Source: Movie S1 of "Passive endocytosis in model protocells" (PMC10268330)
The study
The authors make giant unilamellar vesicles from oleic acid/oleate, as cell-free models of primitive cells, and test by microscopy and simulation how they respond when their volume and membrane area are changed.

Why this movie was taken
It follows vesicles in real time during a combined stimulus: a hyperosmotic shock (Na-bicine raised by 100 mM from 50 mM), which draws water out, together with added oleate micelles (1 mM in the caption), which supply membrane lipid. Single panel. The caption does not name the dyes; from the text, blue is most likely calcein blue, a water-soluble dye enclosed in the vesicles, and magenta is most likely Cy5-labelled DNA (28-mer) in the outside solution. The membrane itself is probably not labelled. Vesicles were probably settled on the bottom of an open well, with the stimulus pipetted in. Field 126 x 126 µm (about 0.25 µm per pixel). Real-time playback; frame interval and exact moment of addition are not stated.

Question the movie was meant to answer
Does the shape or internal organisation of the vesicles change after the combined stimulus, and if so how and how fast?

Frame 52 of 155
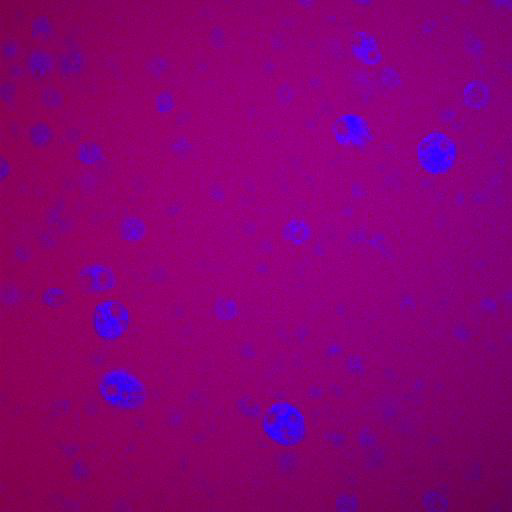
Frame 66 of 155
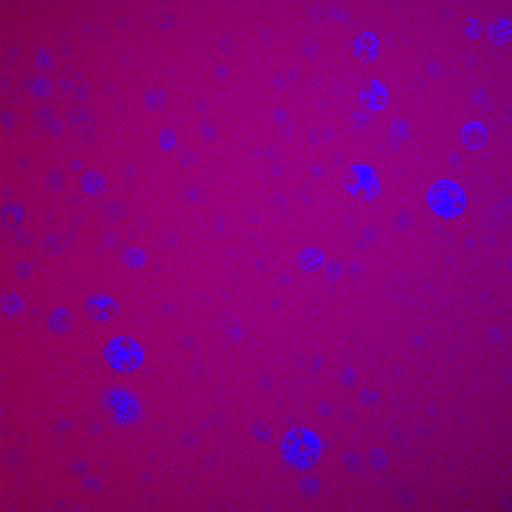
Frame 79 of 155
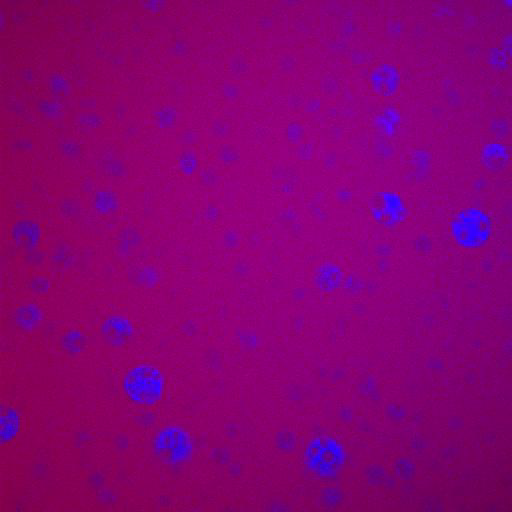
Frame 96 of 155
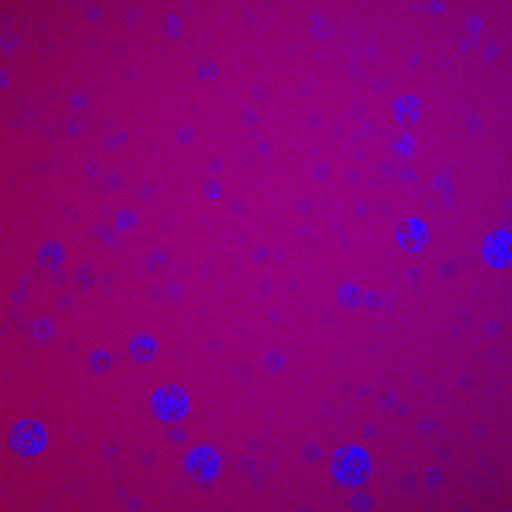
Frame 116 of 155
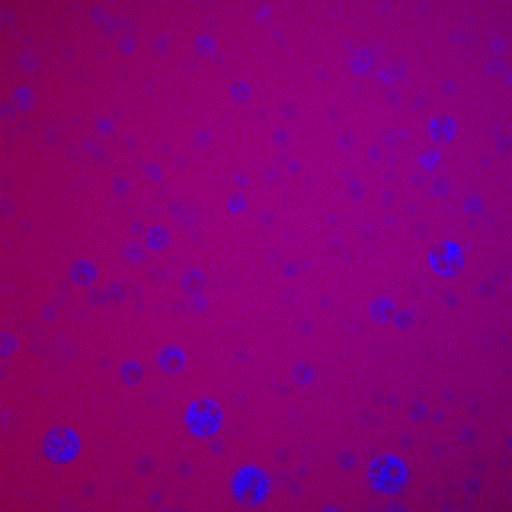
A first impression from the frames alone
Small vesicles become poor in calcein blue but still exclude DNA, while large ones stay bright. Seen: before collapse even small vesicles in focus are strongly filled with calcein blue. After recovery, and most clearly from about frame 115, many small round vesicles are dark discs that exclude the Cy5-DNA yet carry little calcein blue, while the largest remain bright. Established: loss across a membrane scales with area over volume, so a leak empties small vesicles first, whereas uniform bleaching should dim all sizes by a similar fraction. Inference: a size dependence would favour leakage, either slow or as a burst during collapse, over the bleaching proposed in the notes. It could also mean that small vesicles kept proportionally less original lumen after engulfing outside solution, or that some are daughters or different vesicles. Blur mixes signals in small objects, but would weaken their DNA exclusion as well.

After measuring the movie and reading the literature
Small vesicles fade mostly because light bleaches them
After the shock, small artificial cells do lose their blue dye signal while still keeping DNA out, but same-sized vesicles that have only just drifted into the scanned field are bluer, so the fading follows time under the laser and points to bleaching rather than to small vesicles leaking first.

The first reader saw small vesicles that still keep labelled DNA out but have lost most of their calcein blue, while large ones stay bright. What could not be tested comes first: there is no low-dose repeat, unexposed field or larger dye, so the cause is inferred.

The first half of the observation is real. Finding vesicles by DNA exclusion alone, I measured 2-3 um vesicles at steady exclusion (0.08-0.09) whose blue-to-exclusion ratio fell from 1.7 at frame 52 to 0.37 at frame 155; before the shock it was 2-3 at most sizes. Noise does not make such detections. The second half needs correcting: large vesicles fade too, hidden at first by clipped pixels. In all, 122 of 128 tracked vesicles lose blue. The absolute rate has no significant trend with diameter, but fractional loss is larger in small vesicles, which is what leakage would also predict.

The useful test is drift. New vesicles keep entering at the top and left. If dye simply leaked after the shock, newcomers should be as empty as residents of their size. In frames 135-155, 21 of 21 newcomers of 2-6.5 um were above the resident median for their size. Left-entering ones matched for height had 1.13 (n=13) against 0.41 (n=65). Residence improves a per-vesicle model from R2 0.49 to 0.66 (n=108). No newcomer exceeded 6.5 um. This is what bleaching of trapped, unrenewed dye would give.

Some results go the other way or are mixed. A vertical gradient exists already at frames 46-60, and residents show one too; residence is weak at frames 80-100 (rho -0.16, p=0.12). Earlier exposure could explain this, but so could a stimulus arriving unevenly. Blue background did not predict rate, lumens did not clearly fall below the outside level, and the smallest vesicles were already poorer in blue at frames 49-52. A small burst or light-driven leak therefore stays possible.

In the source paper, Fig. 3B ii shows similar pale small discs without comment. Fig. S3, same stimulus and at least an hour later, shows vesicles of about 2 um still bright in calcein blue (by eye), which argues against a general small-vesicle leak. HPTS movies S3 and S4 show no selective small-vesicle loss, on thin evidence. That confocal illumination biases intensities is established (PMC11543600). I conclude ordinary photobleaching, about 80% likely: calcein blue brightness late in this movie should not be read as vesicle contents.

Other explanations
1. Size-dependent slow leak as main cause (about 5%). For: larger fractional loss in small vesicles; blue tends to the outside level. Against: 21 of 21 newcomers keep more dye; Fig. S3 small vesicles retain it after at least 1 h; dyes described as membrane-impermeable.
2. Uneven stimulus: newcomers met it later or more weakly (about 7%). For: vertical gradient already at frames 46-60. Against: left newcomers differ from residents at matched height, and there is no horizontal gradient at 46-60 (rho 0.11, p=0.40). Not fully excluded.
3. Burst leak at collapse (about 20% as a contributor to the early step only). For: at frames 49-52, C/E was 1.5-1.8 in the smallest against 2.0-2.6 at 4-7 um, with no such deficit before. Against: exposure before frame 49 is not controlled; it cannot give later residence-dependent loss.
4. Light-driven membrane leak (about 8%). Predicts both dose and size dependence; untested here. DNA exclusion does not fall.
5. Engulfed solution or blur: can halve E, but lowers C and E together.
6. Focus and settling: more discs appear late, so planes differ; individual vesicles still fade. A chromatic focal offset could affect the small-vesicle baseline.
7. Compression: visible blocks in blue add scatter, but would not create a residence effect.

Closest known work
PMC10268330 (source, opened): nearest. Same vesicles and dye; Fig. 3B ii shows pale small discs, Fig. S3 bright small vesicles; neither is measured against size or exposure. PMC11543600 (opened, passages): confocal illumination bleaches dyes and biases quantitative imaging, while exchanging dyes are replenished. Same principle, other dyes, no vesicles. PMC8323123 (abstract only): light plus an added photosensitiser opens transient pores in GUVs; bears on rival 4. PMC8607435 (abstract only): heated fatty acid vesicles release and reshuffle content; other cause. Searches for size-dependent leakage in oleate GUVs found none. What is left as new is only that brightness in this movie depends on time in the scanned field.

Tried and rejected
Two scripts gave no output and were rerun lighter. Red-to-blue crosstalk could not be calibrated (slope 0.3-0.9), so absolute fractional loss is undetermined. Local blue background as a laser-power proxy: not significant. Looking for lumens below the outside level, which would exclude leakage: inconclusive (2-3 um medians 0.018-0.034 at frame 155). Placebo distance-from-top/left: null at frames 1-20, but negative at 49 and 60 (rho -0.36, -0.28), compatible with either earlier exposure or an uneven stimulus. The earlier residence regression repeated vesicles; replaced by one row per vesicle. Frame interval not given, so no permeability calculated.

